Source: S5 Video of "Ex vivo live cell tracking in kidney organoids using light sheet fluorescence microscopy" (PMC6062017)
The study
The authors dissociate E13.5 mouse embryonic kidneys, re-aggregate the cells into organoids, and use light sheet microscopy to follow labelled cells and developing structures in them.

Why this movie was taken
It is the repeat live-imaging run ("Experiment 2"). An organoid from Wt1-GFP reporter mice was cultured for 24 h, pre-stained with rhodamine-PNA, embedded in an agarose-gelatine gel cylinder and filmed in medium containing PNA. Green: cells expressing GFP from the Wt1 promoter (active in nephron-forming mesenchyme and its derivatives). Red: PNA, used to mark basement membranes. Bright spots in the surrounding gel are reference beads; the caption calls them green, but they look yellow in this overlay. The paper mentions a rod-shaped piece of dust in this organoid, probably the long red rod. Single panel, maximum intensity projection; 31 frames, printed clock 0.0 to 15.0 hr, 0.5 h apart. Scale bar length not stated.

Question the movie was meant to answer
What happens over time to the Wt1-GFP cells, the PNA-labelled structures and the organoid as a whole?

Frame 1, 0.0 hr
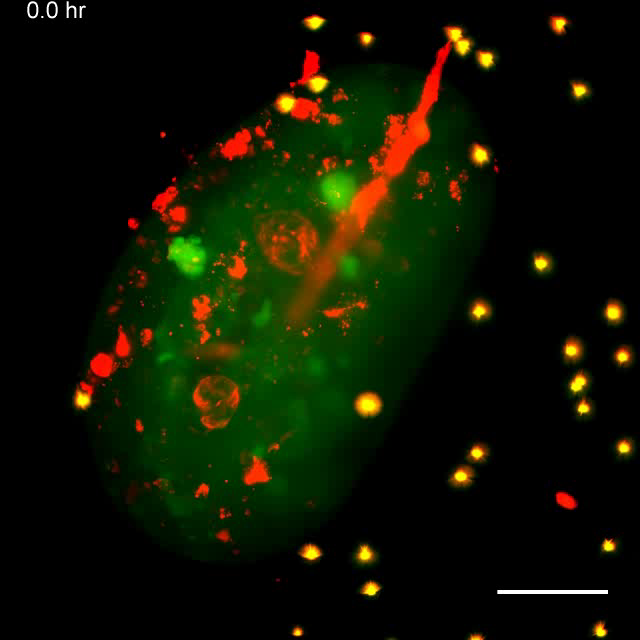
This organoid is a kidney rebuilding itself from single cells. In other re-aggregation work, scattered ureteric bud cells sort out and re-form epithelium, while nephron progenitors gather nearby and, under Wnt signalling, turn from mesenchyme into polarised epithelium that lays down a basement membrane. Wt1 acts in this programme: progenitors express it at modest levels, and expression rises in the proximal nephron, highest in podocyte precursors. Wt1-GFP therefore reports promoter activity and PNA reports the basement membrane around new epithelia, so the movie can test whether the two develop together over 15 h.

After 24 h of culture, the cells have already cohered into one smooth-edged oval tissue with some internal order. Two rounded structures, one central and one nearer the lower end, carry thin PNA outlines with curved lines inside, as expected of epithelial vesicles or folded tubules enclosed by matrix. Two compact clusters are strongly Wt1-GFP positive, and fainter patches lie between; the weak haze may be low expression, autofluorescence or scattered light. The bright clusters sit apart from the PNA-outlined structures, so their identity remains open. Solid PNA clumps, many along one edge, are probably dead cells or trapped lectin rather than basement membrane, and the long rod is probably dust.

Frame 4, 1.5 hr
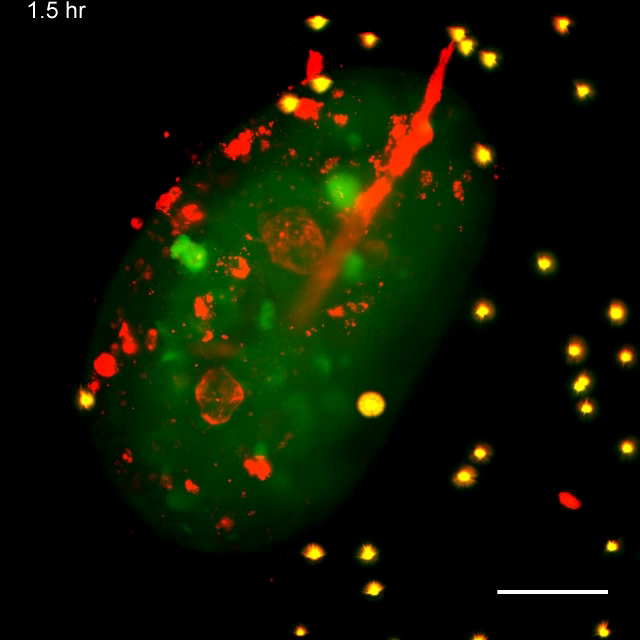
The organoid is drawing in along its length while its epithelia remodel. Its lower end moves inward by a little under a tenth of the scale bar, its upper end slightly less, and its sides stay put, while the gel beads share only a slight sideways drift. The tissue itself is therefore shortening and rounding. Cell adhesion and actomyosin tension probably drive this, as in other re-aggregates.

The lower PNA-outlined structure softens the indentation on its outer side, mostly within the first hour, but its end stays narrower than its main body, so the two-lobed plan persists. The central one may enlarge slightly, and its internal streaks give way to more scattered spots. Cell rearrangement, lumen filling or rotation could each reshape a vesicle this way; a projection cannot separate them.

The Wt1-GFP cluster near the edge does more than tidy up: small bright pieces around it disappear by about 1.0 hr, and its bright area falls by roughly a fifth as it becomes two joined lobes. Cells may be packing together, turning out of view, or being lost. Neither bright cluster has acquired a clear PNA outline.

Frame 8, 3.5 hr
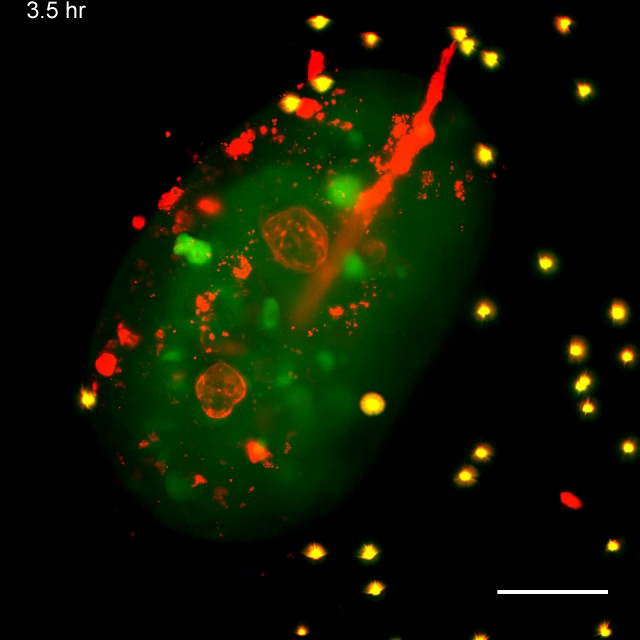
The organoid keeps compacting, and its two PNA-outlined structures are smoothing into better-defined bodies. The lower margin retracts by slightly under a tenth of the scale bar while the upper margin moves less than half as far, and debris at the lower end travels further inward than the margin itself. The tissue is therefore flowing internally as well as shrinking.

The central structure gains a crisper, nearly continuous outline. The lower one blunts its pointed top and keeps a constriction above its narrower end. Epithelial tension or lumen pressure could tauten the basement membrane this way, and added matrix or a shift into better focus could sharpen it.

Small new outlines also become detectable. By 3.5 hr a faint PNA ring lies between the lower epithelium and a weak, brightening Wt1-GFP group, and a partial PNA outline appears just above the lower epithelium. These may be young vesicles forming or coming into view, the first hint that basement membrane and reporter activity can lie side by side.

The Wt1-GFP cluster near the edge keeps its two lobes, shrinks a little more and shifts slightly inward, without a PNA outline. Some PNA clumps break into smaller spots, perhaps as dead cells fragment or neighbours engulf them.

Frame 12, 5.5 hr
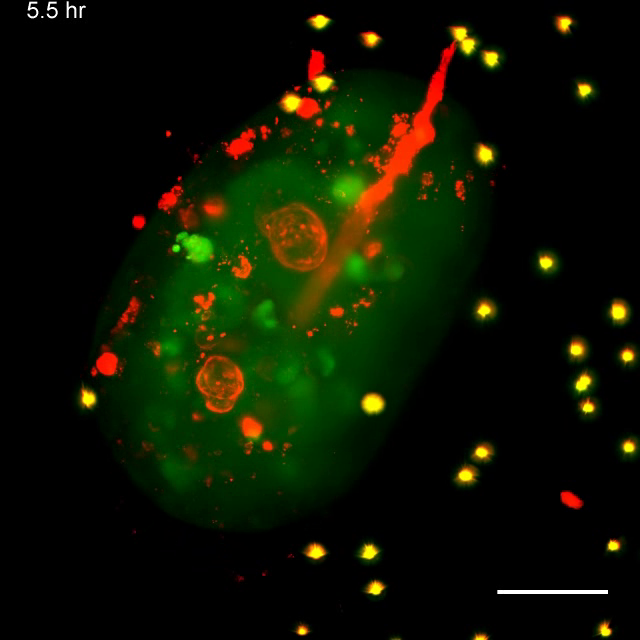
The two epithelia are changing shape in different ways as the organoid goes on compacting. In the lower structure the constriction deepens steadily from 4.0 hr until a small PNA-outlined lobe sits below a rounder main body. This could be budding or folding, though a turning structure could project the same way. The central structure extends a fainter shoulder toward the organoid edge, either a bulge of the same epithelium or another part coming into view. Just above the lower epithelium, the partial PNA outline nearly closes into a thin ring around brighter PNA spots, as a small vesicle holding debris might.

The Wt1-GFP cluster near the edge draws its two lobes together and, from 5.0 hr, sheds small bright spheres on its outer side. They could be loosening cells, but their small, round form also suits blebs from dying cells, which would make its brightness poor evidence of nephron progress. A dimmer Wt1-GFP group farther inside brightens and bends from an oval into a crescent, probably by cell rearrangement.

The lower margin retracts at about the same pace, while a PNA clump inside it moves over twice as far inward, so internal flow continues. Another small PNA clump sits just outside the margin at 4.0 hr and is gone by 4.5 hr, when specks lie farther out in the gel. The organoid is probably losing dead material there.

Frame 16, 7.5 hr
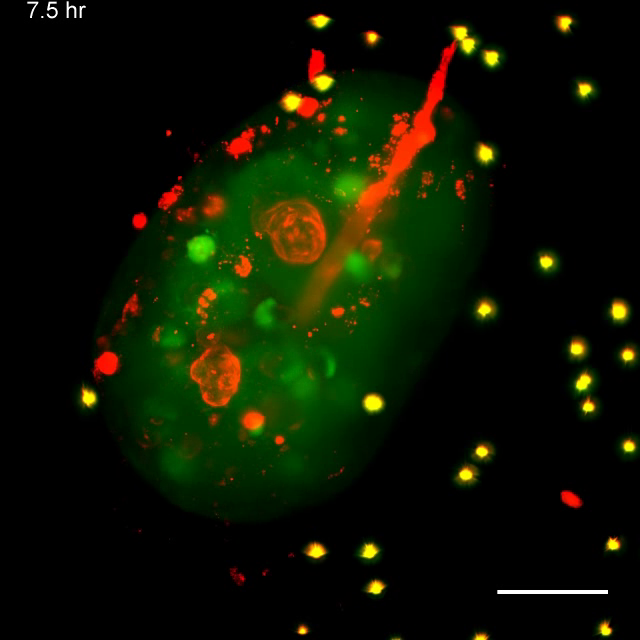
The lower epithelium is still remodelling: its small end lobe broadens and merges into the main body by 6.5 hr, then a new bulge forms toward the nearest organoid edge by 7.5 hr. The earlier lobe was therefore not a stable bud; cells may be rearranging within a pliable basement membrane, or a folded structure may be turning. The central epithelium becomes rounder and keeps its shoulder, with curved PNA lines inside that suggest folds or overlapping walls.

The Wt1-GFP cluster near the edge rounds into a compact ball. Its outer spheres are nearly gone by 6.5 hr, and its total signal falls by almost a fifth in these two hours, which favours loss of material over cells being drawn back in.

Two Wt1-GFP crescents now each curve around a dark, round space. The inner one persists, and a second, between the lower epithelium and the opposite side, sharpens into a thin crescent that faces a faint PNA arc across its space. Cells on one side of a small vesicle would look like this, and in fetal kidneys WT1 is stronger on one side of renal vesicles and comma- and S-shaped bodies [PMC8293116]. The resemblance is suggestive, but the outlines are incomplete.

The lower margin retracts by slightly under a tenth of the scale bar, so compaction continues.

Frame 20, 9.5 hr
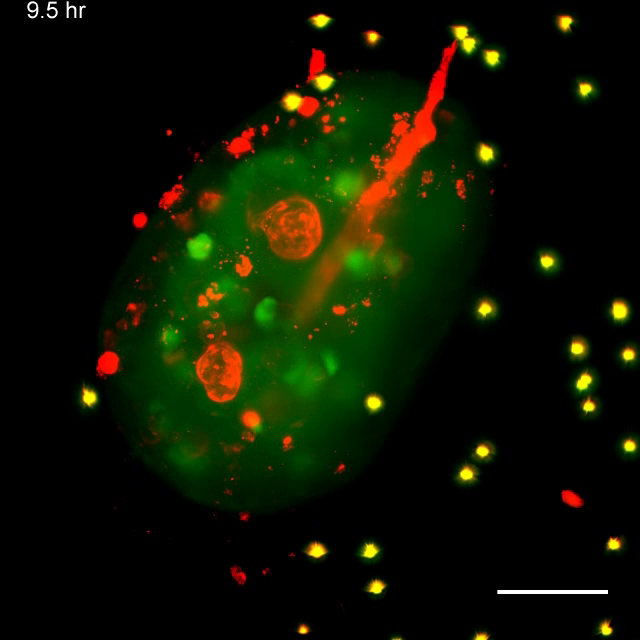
The Wt1-GFP crescents are gaining PNA partners. The faint PNA arc facing the second crescent closes into a thin ring by 9.0 hr, with GFP cells thickening along one side, and the dark space beside the inner group carries a faint outline at 8.5 hr. The inner group itself fills from a crescent toward a bean. Young vesicles with Wt1-rich cells on one side would fit, though projection can overlay separate layers.

The lower epithelium again fails to keep an outgrowth. Its bulge toward the organoid edge flattens gradually from 8.0 hr, leaving a smoother, narrower body with a shallow waist above its lower end. Bulges that come and go fit rearranging cells or a slowly turning structure better than a committed branch. The central epithelium rounds further, and its shoulder now looks like a short tapering neck, perhaps a tubule joining it or an overlapping fold. The small PNA ring just above the lower epithelium, partly hidden by bright spots around 7.5 hr, shows clearly again by 9.0 hr, so it has lasted more than three hours, which favours a vesicle over a dying cell.

The cluster near the edge stays compact but loses about a quarter more of its signal. The lower margin retracts by about a tenth of the scale bar, and a PNA clump appears at its outer surface from 8.5 hr, probably dead material being extruded.

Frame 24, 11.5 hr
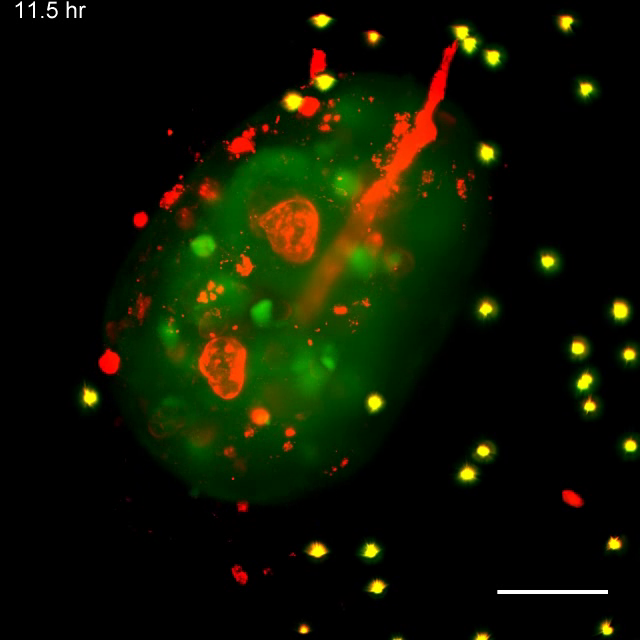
Several Wt1-GFP groups now have firmer PNA outlines beside them. From 10.0 hr a distinct PNA arc bounds the far side of the dark round space against the inner group, whose bean shape loses its notch by 10.5 hr as it becomes smaller and brighter. A thin PNA ring still borders the second group, and another ring near the dust rod sharpens around a dim Wt1-GFP spot. Proximal nephron cells on one side of a young vesicle could look like this, but projection can also overlay unrelated layers.

Other Wt1-GFP patches strengthen: a broad one beside the second group, and a weak band that now stands out as a cap around the upper side of the central epithelium. Meanwhile the ball near the edge keeps shrinking and dimming, so reporter signal is rising in some places and falling in others rather than fading overall.

The central epithelium changes gradually from round to a tapered, angular body, its neck blending into the taper, probably as cells rearrange or the structure turns. The lower epithelium keeps its shallow waist, and the faint ring above it persists and widens.

The lower margin retracts by another slightly under a tenth of the scale bar, so compaction shows no clear slowing.

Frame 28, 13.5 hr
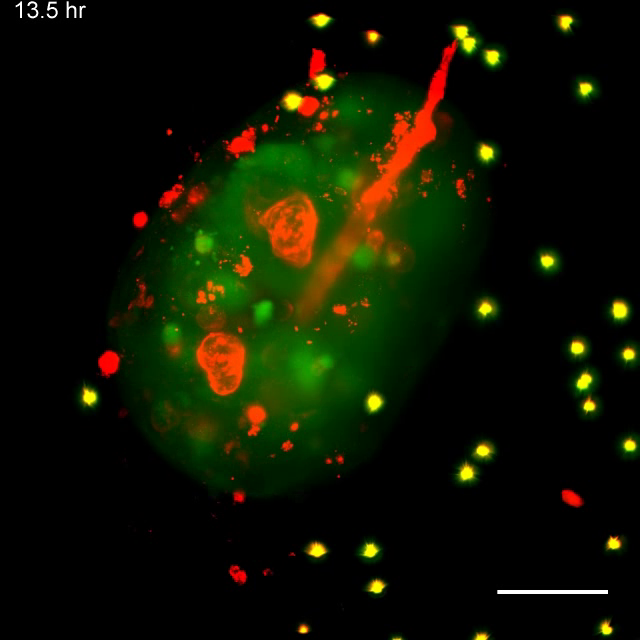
Cells in the Wt1-GFP cluster near the edge are probably dying. The cluster is still a ball with a small trailing strand at 12.0 hr, turns ragged by 12.5 hr, scatters small GFP-bright fragments at 13.0 hr, and by 13.5 hr keeps a smaller, dimmer core with few fragments left. This burst, echoing the spheres seen around 5.0 hr, is the latest step in a gradual decline: total signal is now less than a fifth of its starting value. Repeated shedding with steady shrinkage suits apoptotic blebbing and clearance by neighbours better than migration, though no death marker confirms this. Its brightness therefore should not be read as nephron progress. The other initially bright cluster, beside the upper part of the rod, also fades.

Elsewhere, the inner Wt1-GFP group persists beside its dark, PNA-edged space. The second group holds a thin curve until 12.5 hr, then becomes a rounder spot that meets its PNA ring, now smaller and brighter by 13.5 hr. A vesicle-like pairing remains possible, but its layered form is unstable.

Both large epithelia survive and keep remodelling: the central one narrows into a blunt lower lobe, and the lower one's waist deepens. The ring above the lower epithelium endures and fills with PNA signal. The lower margin retracts slightly again, so compaction continues.

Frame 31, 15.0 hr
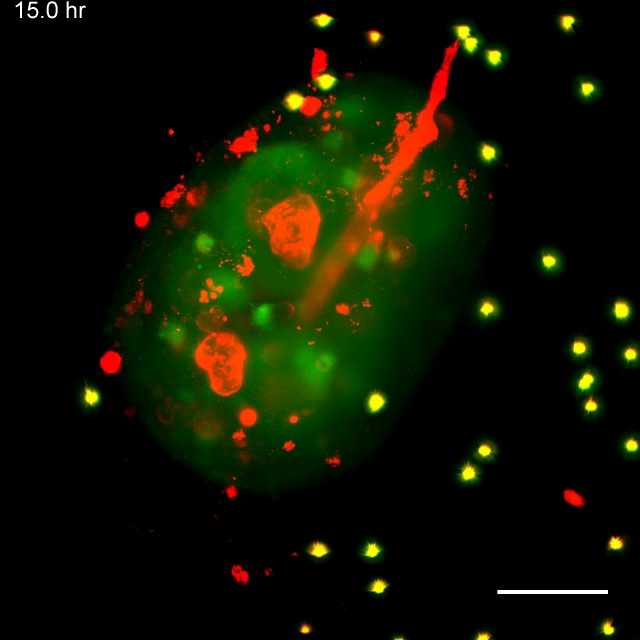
Both large epithelia are still changing shape as the movie ends. The lower one pushes its upper part toward the nearest organoid edge, steadily from 14.0 hr, so its waist deepens and a broad lobe sits above a narrower one. Given its earlier transient bulges, this could be folding or turning rather than a committed branch. The central epithelium broadens slightly, and its PNA spots blend into a fuller, streaked signal, probably from overlapping walls or more bound lectin.

The inner Wt1-GFP group stays beside its dark, PNA-edged space. The former crescent, now a round spot, largely overlaps its small PNA ring, which is clearer, and a broad Wt1-GFP patch beside it is still bright. These lasting pairings favour young vesicles, though projection cannot prove contact. The dying cluster remains a small, dim core with almost no fragments, consistent with clearance, and a small GFP group on the outer side of the lower epithelium spreads and dims.

The lower margin retracts by about a twentieth of the scale bar in these 1.5 h, close to its earlier pace, while nearby PNA clumps shift mostly sideways. Over 15 h, the organoid has shortened by about a sixth without narrowing and its epithelia have survived, but no clearly mature nephron has formed.

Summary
Dissociated embryonic kidney cells cohere, sort and rebuild epithelia. In other re-aggregates, Six2-positive nephron progenitors surround ureteric structures, and vesicle-like, tubular and podocyte-marker-positive epithelia appear [PMC4468097]. Here the tissue is already cohesive at 0.0 hr and compacts throughout at a fairly steady pace. Its lower margin retracts by about six-tenths of a scale bar by 15.0 hr, its upper margin by about two-tenths, and its width hardly changes, so it shortens by about a sixth and becomes rounder. Adhesion and actomyosin tension probably drive this; the rod, fixed across the upper half, might hold that end.

Two PNA-outlined epithelia persist and remodel. The central one goes from round to angular. The lower one makes transient bulges (5.5 and 7.5 hr) and ends with a waist and two lobes. Folding, lumen change or rotation could each explain this.

The Wt1-GFP cluster near the edge shrinks from the start, shedding pieces around 5.0 and again around 13.0 hr, and keeps about 15% of its signal, probably through cell death. Faint PNA outlines lie near weaker Wt1-GFP groups from about 3.5 hr and become clearer from 8.5 hr, suggesting young vesicles. No clearly mature nephron appears.

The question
The movie answers partly. The organoid's fate is clear: it compacts along its length but stays intact (0.0 against 15.0 hr). The two large PNA-outlined structures survive, change shape and gain signal (3.5, 7.5, 11.5 and 15.0 hr).

Wt1-GFP cells have mixed fates. The two clusters that start brightest both dwindle, one near the edge and one beside the upper rod. A smaller group on the rod's other side brightens until about 8 hr and then dims. The inner group becomes smaller and brighter beside a PNA-edged space, the second group goes from crescent to a spot overlapping a PNA ring, and a broad patch beside it strengthens. Such opposite changes argue against general bleaching. Whether these cells are becoming nephron epithelium remains open, because projection can overlay separate layers, single cells are not resolved, and GFP reports promoter activity rather than fate.

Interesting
1. A broad, weak Wt1-GFP cap sharpens around the upper side of the central epithelium (7.5 to 15.0 hr), separated from it by a darker gap. It could be cap mesenchyme around ureteric epithelium. Confidence is moderate that the band is real, because the haze elsewhere does not brighten, but low on identity. Staining for Six2 and a ureteric marker such as calbindin, viewed in optical sections, would test it.

2. PNA signal roughly doubles in the lower epithelium and also rises in the central one by 15.0 hr, while the beads lose about a third of their signal in the same channel. In the authors' other organoid movie PNA signal also rises as the beads dim. This suggests more matrix or more bound lectin, including lectin inside the epithelium. Confidence is high that signal rises, low on cause. Laminin staining, and a run without PNA in the medium, would separate these.

3. A PNA clump appears just outside the lower margin at 4.0 hr, debris then lies in the gel beyond it, and another clump rides the retracting surface from 8.5 hr. The organoid may be expelling dead cells or leaving them behind as it compacts. Confidence is moderate. A live caspase reporter would test death, and myosin inhibition would test whether contraction is needed.

